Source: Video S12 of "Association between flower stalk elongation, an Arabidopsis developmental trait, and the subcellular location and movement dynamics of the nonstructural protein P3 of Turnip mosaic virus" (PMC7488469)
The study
The authors compare P3 from two TuMV strains, UK 1 and JPN 1, that affect Arabidopsis development differently. They express fluorescent P3, wild-type or with single amino acid changes, in Nicotiana benthamiana leaves by agroinfiltration and image by confocal microscopy.

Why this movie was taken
To follow P3-GFP in living leaf cells. If it is S12, the protein is the JPN 1 form with threonine 279 changed to lysine (P3[JPN1 T279K]-GFP), 2 days after infiltration, with no virus infection. Green is P3-GFP. The red signal is not explained for this file; it may be chlorophyll autofluorescence, which the paper records separately. Single panel, 20 frames, 512 by 512 pixels; frame interval and total time not given. Scale bar 20 µm.

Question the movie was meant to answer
How is the green protein distributed in the cells, and does any of the signal change position over time?

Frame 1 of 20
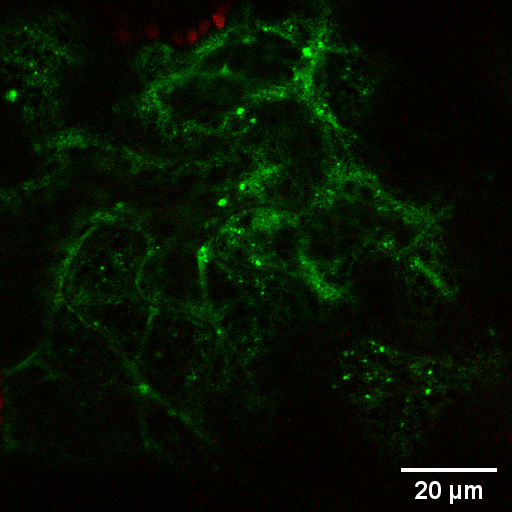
These are lobed epidermal cells of *N. benthamiana*, whose large vacuoles squeeze the cytoplasm into a thin layer under the wall and into strands that thicken where they meet. Several cells express here: narrow, unlabelled sinuous lines, each flanked by two layers of P3-GFP-bearing cytoplasm, are the shared walls where neighbours interlock. One rounded mesh region in mid-field is a lobe of one cell pushed into another. Without infection, P3's placement reflects P3 itself and host machinery. In other potyviruses P3 localizes to ER (watermelon mosaic virus [PMC11237411]) and, for tobacco etch virus, was reported in Golgi-associated inclusions moving along actin; the C-terminal part of TuMV P3 is needed for it to form cytoplasmic puncta [cited in PMC10149851]. The movie asks whether this P3, probably the JPN 1 T279K form, behaves similarly.

P3-GFP occupies two pools. A weaker one forms a fine mesh in the cortical cytoplasm and extends along strands, a pattern that fits ER, though no ER marker confirms it. The second is concentrated in bodies from below 1 to about 2 µm across, some clustered in one cortical patch, others on strands or at junctions. These could be Golgi- or ER-exit-site-associated inclusions, or aggregates from overexpression. The row of separate bodies along one cell edge, which lack P3-GFP, is probably chloroplasts. One frame cannot show which bodies are mobile.

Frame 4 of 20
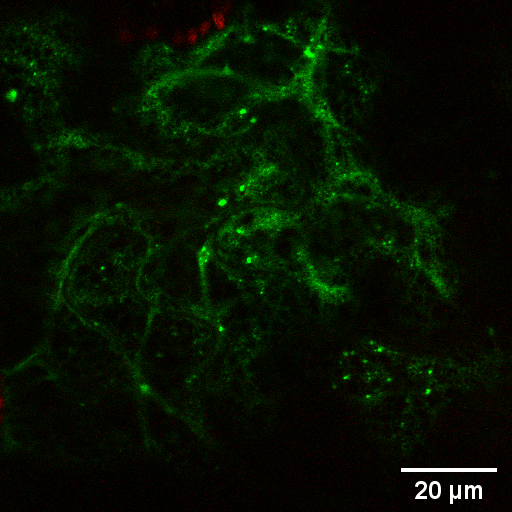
The cytoplasm rearranges its P3-GFP-bearing mesh faster than it relocates most of the bright bodies. Toward the margin of the cell that carries the main strand junction, crossed strands regroup into a broader curved band. Dark gaps in the cortical mesh also change outline, as expected if vacuole and organelles push against a moving ER network, although strands sliding through the focal plane could contribute.

Most bodies hold their place: the clustered cortical patch keeps nearly the same arrangement, and the large bodies in mid-field barely shift. One body inside the rounded lobe is an exception. It travels about 2 µm in steps of roughly 1.2, 0.7 and 0.4 µm, so it is slowing. A fainter spot near it also appears at a different place in each frame, while another bright body in the same lobe and the probable chloroplasts stay put, so this is not sample drift.

The bodies therefore differ in mobility. The stationary ones are probably tethered to cortical ER or caught in quiet cytoplasm, while the mover may be hauled by myosin on actin or simply carried by its surroundings. Without a frame interval, no speed can be given to separate these.

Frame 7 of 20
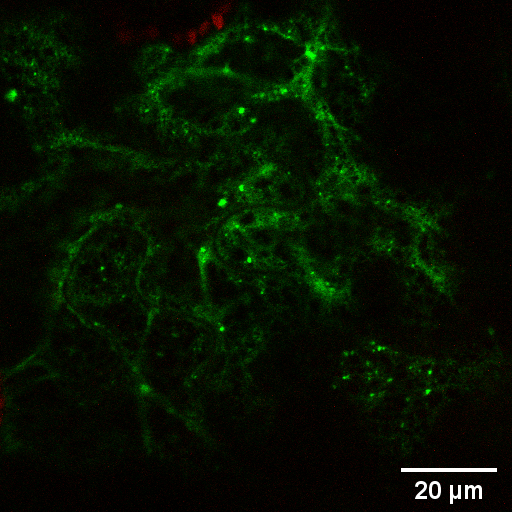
The cytoplasm keeps remodelling the network that carries P3-GFP while the brightest bodies stay anchored. Below the main strand junction, the broad descending band opens into finer branches with dark gaps. The arched mesh it feeds also changes, its separate lower band blending into a more irregular network by frame 7. Such reshaping fits ER tubules and sheets being pulled along actin, though bulk cytoplasm moving through the focal plane would look similar.

A side strand meeting that junction turns from smooth to beaded: a bright body appears there in frame 6 and is still there in frame 7. It may have been carried along the strand and paused, but no approach is visible, so arrival from another depth or local accumulation of P3-GFP remains possible.

The large mid-field bodies and most of the cortical patch hold position; two patch bodies begin to creep, each by less than 1 µm. In the rounded lobe, the earlier mover is parked, while a second bright body loses its compact form between frames 6 and 7, leaving a diffuse patch. Mobility of the large bodies looks intermittent, which fits transient tethering. Fine beads in the strands change pattern between frames, so faster flow there could pass unseen.

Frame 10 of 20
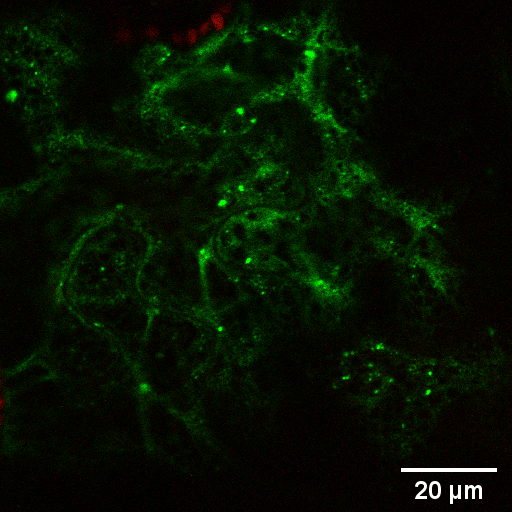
The P3-GFP-bearing network keeps turning over around bodies that mostly stay fixed. In the rounded lobe, the diffuse patch left by the second bright body is replaced between frames 7 and 8 by a dark gap 2-3 µm wide, which persists through frame 10 beside older gaps that barely move. An unlabelled organelle or vacuolar lobe has probably pushed in and displaced the ER-like membrane, though a small change in depth could look similar. Toward the cell margin, the forked band also redistributes its signal, brightening at its upper fork while the link below thins.

The bright body on the side strand is gone by frame 8, leaving only weaker beads. Its stay was brief, which fits a passing carrier better than lasting local accumulation, but no exit path is visible and it may have left the focal plane.

The large bodies, including the earlier mover, and most of the cortical patch keep their positions, so reshaping of nearby mesh is not enough to sweep them along. One body at the edge of the patch does not stay: it creeps a further 1.2 µm around a dark mesh opening while its neighbours hold. Tethering or confinement therefore varies between bodies only a few micrometres apart.

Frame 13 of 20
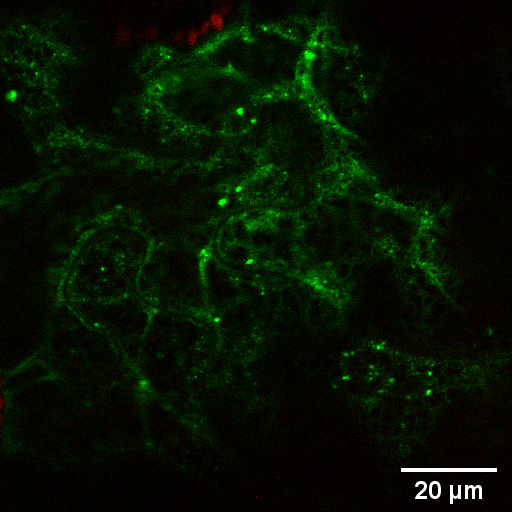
The cell shifts a P3-GFP body that had been resting on a lower strand beside a shared wall: it holds place from frame 10 to 12, then moves about 1.7 µm in one interval toward the strand junction. Most of its neighbours and the probable chloroplasts stay put, so the sample has not drifted, and the strand it leaves keeps its course. This second pause-then-move event fits release from a tether followed by transport along the strand, probably by myosin, better than the strand sliding beneath it.

Two bodies move more gently. The smaller of the mid-field pair starts to edge toward its larger partner after frame 11, by about 0.6 µm, and the body at the edge of the cortical patch creeps another 0.9 µm while most of the cluster holds.

Meanwhile a neighbouring cell draws its ER-like mesh into tighter strands. Below the main junction, the broad patchy band narrows and its edge extends about 2-3 µm toward the cell margin. The forked band there resolves into slimmer arms around a clearer dark gap, with a tapering tail. Tension from actin-based pulling would do this, although strands settling into the focal plane could look similar.

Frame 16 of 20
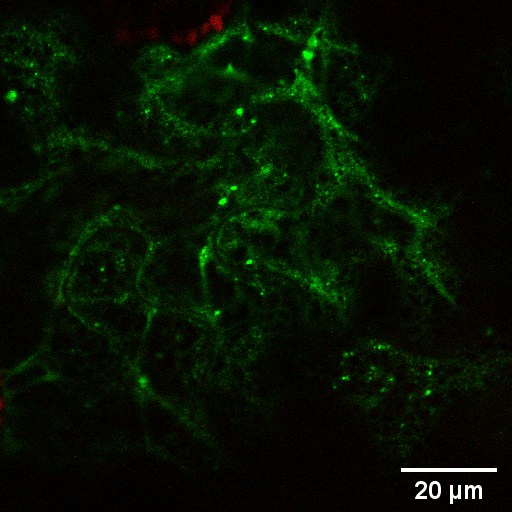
The cell with the main junction keeps reorganising its P3-GFP-bearing cytoplasm, but now joins strands as well as drawing them out. A gap between the broad band below the junction and the arm toward the cell margin fills progressively, leaving one nearly continuous strand by frame 16. Over the same interval the limb above the junction thins and the junction widens into a triangular sheet, as if ER-like membrane and cytoplasm were redistributed into it, probably by actomyosin pulling. Strands tilting into focus could also contribute.

In the neighbouring cell, the body that stepped in frame 13 carries on: it advances about 1.5 µm more by frame 15, ending beside rather than on its old strand, then stops. Its run thus covers a little over 3 µm in three intervals between two rests. The smaller of the mid-field pair edges about 1 µm toward its larger partner over these intervals, while the partner stays put. The run looks more like motor-driven transport and the creep more like carriage by local membrane, but without a frame interval neither can be assigned. The cortical cluster largely holds its arrangement, consistent with local tethering.

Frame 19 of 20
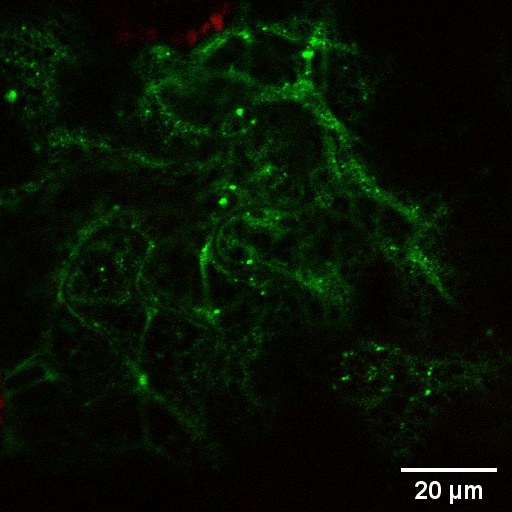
The cell now partly undoes the joining seen by frame 16: the widened sheet below the main junction divides into a long outer strand and a shorter inner limb. The sheet's inner edge loses its signal first. By frame 19 a narrow dark cleft several micrometres long separates the two strands, leaving a small mesh patch nearly isolated below the limb. ER-like membrane and cytoplasm are probably being drawn into separate actin-supported strands while vacuole fills the gap, although a shift in depth could help open it. The side limb feeding the junction also thickens, suggesting redistribution along the network rather than simple P3-GFP loss.

The smaller mid-field body nearly stops, moving about 0.3 µm. Of the two bodies above the junction, the lower keeps its place while the upper broadens into the strand crossing there; it stays about as bright, so spreading or merging fits better than leaving focus. Near the lower-left strand junction, a faint swelling travels about 2 µm along its strand toward the branch point, so some strand-borne signal does keep moving. The cortical cluster largely holds its arrangement, so local tethering still fits most large bodies.

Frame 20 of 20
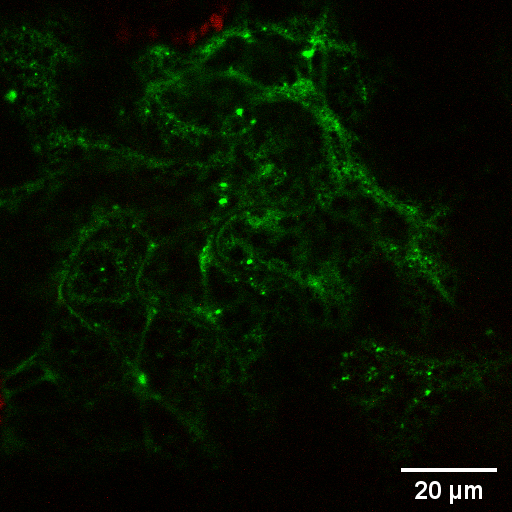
The movie ends with the smaller body of the mid-field pair making its largest single step. It shifts about 1.5-1.8 µm around its larger partner in one interval, staying roughly 3.5 µm from it, while the partner and most other bodies hold still. After slow creep and a near-stop, this abrupt step suggests brief release from a tether followed by a myosin-driven step, or a short burst of local cytoplasmic flow.

In the adjoining cell, across the shared wall, part of the network that had just split rejoins. The inner limb reconnects with the outer strand at its lower end, closing the cleft into an enclosed gap. ER-like membrane probably fused or was pressed together there, unless it moved into the focal plane.

Overall, P3-GFP occupies a continually remodelled, ER-like network plus mostly stationary bodies, a few of which creep or move in short, intermittent steps. No sustained streaming of the large bodies is visible; fine signal in the strands changes too much between frames to be followed. Actin, Golgi and ER involvement remains inferred.

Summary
Several interlocking epidermal cells, separated by sinuous shared walls, hold P3-GFP in two pools: a fine, ER-like network in the cortical cytoplasm and strands around vacuole, and bodies up to about 2 µm across. No marker confirms that the network is ER or that the bodies are Golgi-associated.

The cells remodel the network throughout. In the cell with the main junction, the forked band near the margin regroups by frame 4 and slims by frame 13. The band below the junction narrows by frame 13, joins neighbouring strands by frame 16, splits by frame 19 and partly rejoins by frame 20. Actomyosin pulling probably drives this, though depth changes may contribute.

Most large bodies stay put, including much of the cortical cluster. A few move: one in a rounded lobe travels about 2 µm by frame 4 and then parks. Another, on a lower strand, moves about 4 µm in total, mostly in one run between frames 12 and 15. The smaller mid-field body creeps from frame 11, nearly stops, then steps 1.5-1.8 µm at frame 20. One cluster body creeps about 3.6 µm over the movie while its neighbours hold. Times exist only as frame numbers.

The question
The movie answers this partly. It shows the distribution clearly: P3-GFP lies in a network plus discrete bodies in every frame. It also shows that some signal changes position. The network changes shape (compare frames 1, 13, 16 and 20), and individual bodies move (frames 1-4, 12-15, 19-20) while most neighbours and the probable chloroplasts stay nearly in place, which argues against sample drift. No sustained streaming of large bodies is visible, but the fine signal in strands changes so much between frames that faster flow there could be missed.

It cannot show speed, the compartments involved or whether motors pull the bodies. Without a wild-type comparison or certain file identity, it also cannot show what T279K changes.

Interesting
1. Bodies resist network remodelling. Most stay fixed while nearby mesh reshapes, suggesting anchorage, perhaps at ER-plasma membrane contact sites; in *N. benthamiana*, the contact-site protein SYT1 marks stable spots on stationary ER, with less on motile strands [PMC5100027]. I am fairly sure of the immobility, but the anchor is a guess: many Golgi and other organelles in this leaf are also nearly immotile [PMC4591342]. Co-imaging contact-site, Golgi and actin markers, with latrunculin or dominant-negative myosin XI, would test it.

2. Bodies may move in two ways. The lower-strand body runs a little over 3 µm in three intervals while its strand stays in place, whereas a cluster body and the bright spot near the lower-left branch point creep by tenths of a micrometre per frame. That spot drifts about 2 µm between frames 7 and 20, apparently off the branch point, while a swelling on the adjoining strand follows in the same general direction. Confidence is moderate for the difference and low for the mechanism: even inert inclusion bodies of this size move at Golgi-like speeds in these cells [PMC4591342], so movement alone does not show a motor on P3. Fast, timed z-stacks with a labelled ER or actin would separate carriage from transport.

3. The mid-field pair may be linked. The smaller body approaches from about 5.4 to 3.4 µm and finally swings around its fixed partner, perhaps on a shared ER tubule or toward fusion. Confidence is low; one pair could be chance. Longer tracking of many pairs, plus photobleaching one body to detect exchange, would test it.

